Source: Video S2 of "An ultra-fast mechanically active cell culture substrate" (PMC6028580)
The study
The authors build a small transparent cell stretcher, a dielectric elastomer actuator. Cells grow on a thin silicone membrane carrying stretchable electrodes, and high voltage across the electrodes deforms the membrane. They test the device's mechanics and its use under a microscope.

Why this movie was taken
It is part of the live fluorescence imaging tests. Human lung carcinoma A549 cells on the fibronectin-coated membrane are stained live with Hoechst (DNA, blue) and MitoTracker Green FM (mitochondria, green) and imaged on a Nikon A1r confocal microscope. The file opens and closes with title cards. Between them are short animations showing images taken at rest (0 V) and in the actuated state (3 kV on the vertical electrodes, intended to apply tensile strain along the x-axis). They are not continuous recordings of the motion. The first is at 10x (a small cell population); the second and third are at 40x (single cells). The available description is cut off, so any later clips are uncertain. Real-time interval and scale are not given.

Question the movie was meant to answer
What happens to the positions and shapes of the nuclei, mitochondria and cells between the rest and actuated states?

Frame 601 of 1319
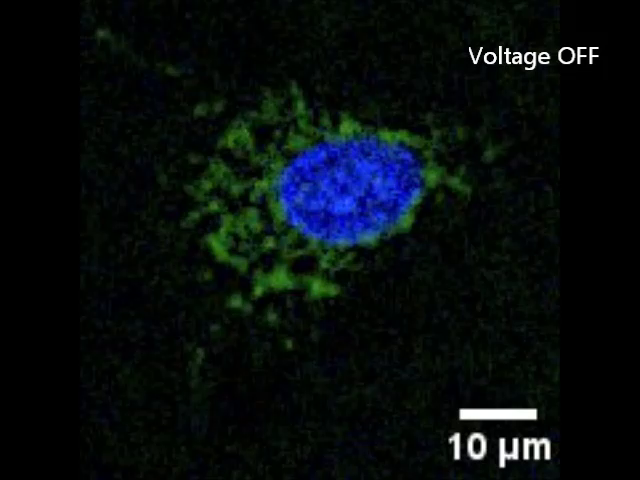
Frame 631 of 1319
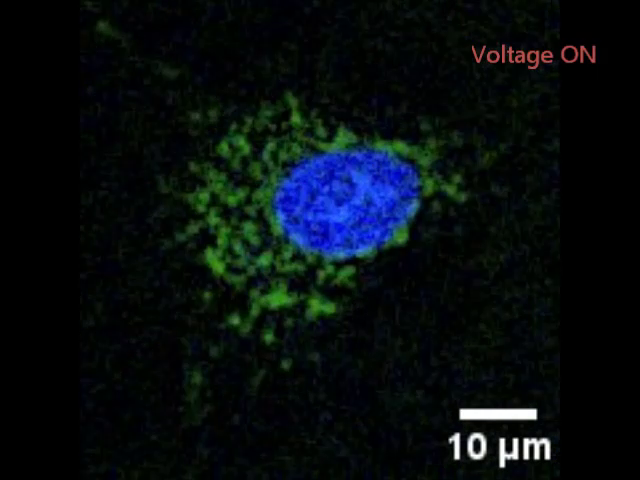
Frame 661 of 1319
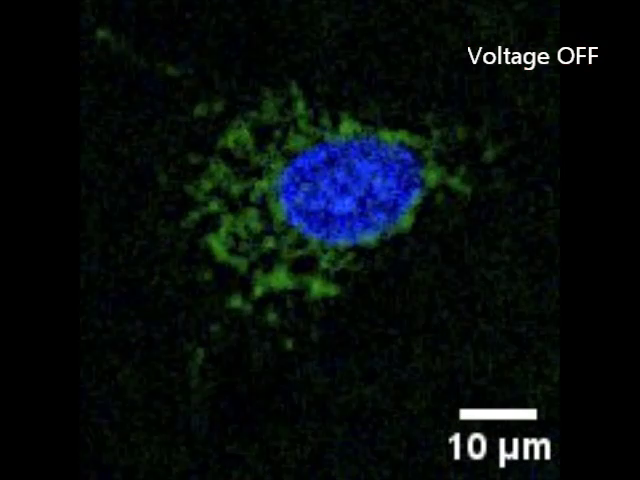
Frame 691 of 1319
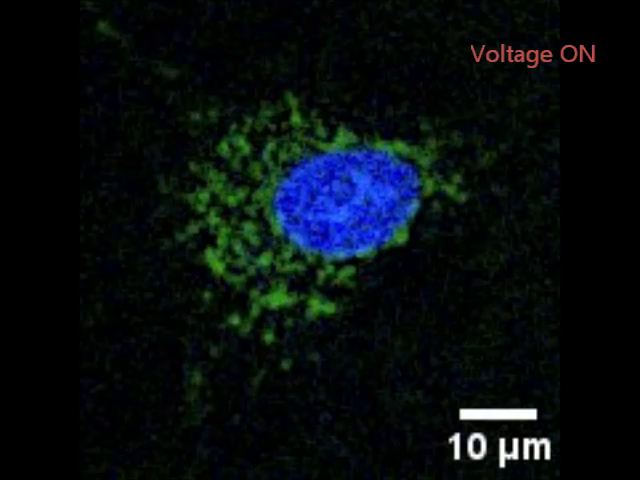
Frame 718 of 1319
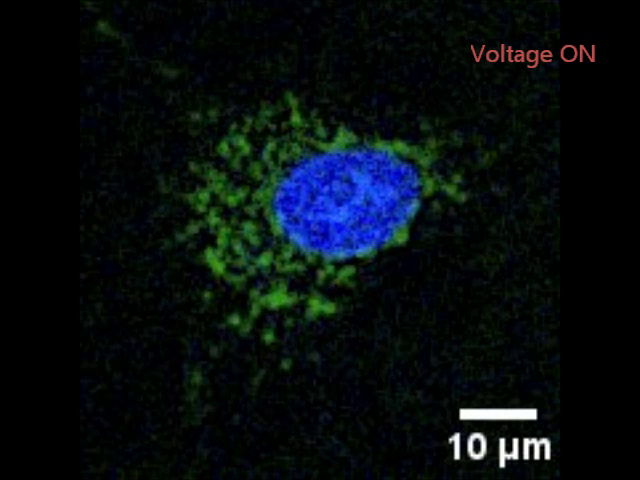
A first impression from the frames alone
The first 40x cell lengthens top to bottom, not along the stated stretch axis. MitoTracker landmarks above the nucleus shift down by about 1 µm and those below by about 2.3 to 2.5 µm. This is about 5% lengthening top to bottom, with no measurable gain in width. The 10x field and the second 40x clip lengthen horizontally, and the 10x field changes by less than 1% across the strip. Simple membrane coupling along x cannot produce this. The field may be rotated, the other electrode pair may have been driven, or local strain may be unusual. The background does not say which, and the choice decides whether the nucleus was loaded across its short axis.

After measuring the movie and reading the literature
Clip turned sideways makes stretch look off-axis
In the one close-up clip where a cell seems to stretch across the device's pull, the paper's own figure shows the same image turned by a quarter turn, so the cell is most likely just stretching along the pulling direction.

First, what could not be tested: no raw microscope metadata, beads or electrode edges exist for the 40x field. The true stage orientation therefore rests on the authors' axis labels.

A549 cells sit on a silicone membrane that, at 3 kV on the vertical electrodes, should lengthen along x. In one of the three clips, showing one cell in one replayed pair of stills, the cell instead lengthens top to bottom on screen.

That observation is right. Mitochondrial texture shows about 5.5% vertical lengthening and 0.9% horizontal shortening. The method recovers synthetic stretches in the correct axis and finds nothing between replayed stills. The other two clips stretch horizontally: 11.2% from 56 of 65 nuclei at 10x, and about 7.7% with some shear in the second 40x clip. One field of Video S1 also stretches horizontally, about 4% within its 2 ms.

The apparent conflict is one of display. Figure 6c is the same cell turned a quarter turn, with x marked as the stretch axis. Of 8 right-angle orientations, only the unmirrored 90 degree one puts the figure's arrowheads on mitochondria; a sweep of 144 orientations peaks at the same angle (68.5, next best away from it 49.4). Movie vertical displacement follows figure x-displacement, r = 0.91 over 30 of 32 arrows, with 27 of 30 agreeing in sign. Against this, three arrows disagree in sign, the perpendicular component agrees only moderately (|r| = 0.64), and I read the arrows by eye. None of these favours another orientation.

So the same image is shown in two orientations: that is seen. That the figure's orientation is the device's is inferred, supported by the stated drive on the vertical electrodes. Driving the other pair would mainly compress x, with only a few percent along y. A focus change is likely in this device but would not stretch one axis.

The reader listed rotation first among possibilities, so the interpretation is partly supported; off-axis loading and unusual local strain are not. The nucleus was loaded roughly across its short axis, as Figure 6c already shows.

One detail remains. Mitochondria near the nucleus spread by about 5.5%, a far tail by 11-12%, and the nucleus by about 2-4% with wide uncertainty. This is one cell without a membrane marker, so no grading of strain is claimed beyond it. The paper plots these arrows and remarks on incomplete transfer; PMC12308074 measured uneven nuclear and cytoplasmic strain in more than 300 cells.

Practical result: rotate the first 40x clip by 90 degrees counter-clockwise before measuring strain from it.

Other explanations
1) Horizontal electrode pair driven, no rotation. Against: that mode compresses x by up to 12% and lengthens y only about 2-3% at 4 kV (the figure legend and caption disagree on colours, the text fixes x as the compressed axis); here +5.5% against -0.9%, and the text states vertical electrodes. Not directly testable. Probability 0.01. 2) Cell-specific or local membrane strain along y. Against: Fig. 6c puts the motion on x, and the far tail gives 11-12%, near the 11-12% membrane-scale strain at 10x. For: only one cell, no membrane marker. Probability 0.01. 3) Focus or magnification artefact. The paper reports about 30 um out-of-plane motion and refocusing, which may affect nuclear outline and brightness, but a magnification change would be isotropic. Probability <0.01 as the main cause. 4) The figure, not the movie, is wrongly oriented: see novel case, 0.03.

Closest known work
Nearest: PMC6028580 (source, opened), Fig. 6c: same cell, same displacements, correctly labelled axis; it does not say that the clip is turned or give a strain value for the mitochondria. PMC12308074 (opened, passages): MDCK monolayers, >300 cells, 25% stretch; nuclear strain about half the cell mean, cytoplasm about twice; same idea of uneven transfer, but far better sampled. PMC4605784 (opened, passages): equibiaxial stretcher, 8 cells; cell strain consistently below membrane strain, mitochondria imaged. Left as new: only the note that the clip and figure differ by 90 degrees, which is not biology.

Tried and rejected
First strain script gave no output (probably timed out); rewritten. Matches for the lower dot at (358,285) and the bottom-left streak jumped with patch size (one branch gives -6% or -11%); they are ambiguous and were not used for or against. Unscaled figure arrows give a false strain of 0.29. Nuclear area gain of about 4.5% not used, because refocusing can change it. Crude S1 edge positions replaced by texture tracking: 4% within the 2 ms clip, below the 11% of the 10x field; the paper's step response is only about half complete at 1 ms. A nucleus measurement in the second 40x clip failed to separate its two nuclei. Four literature searches returned nothing on this specific point.

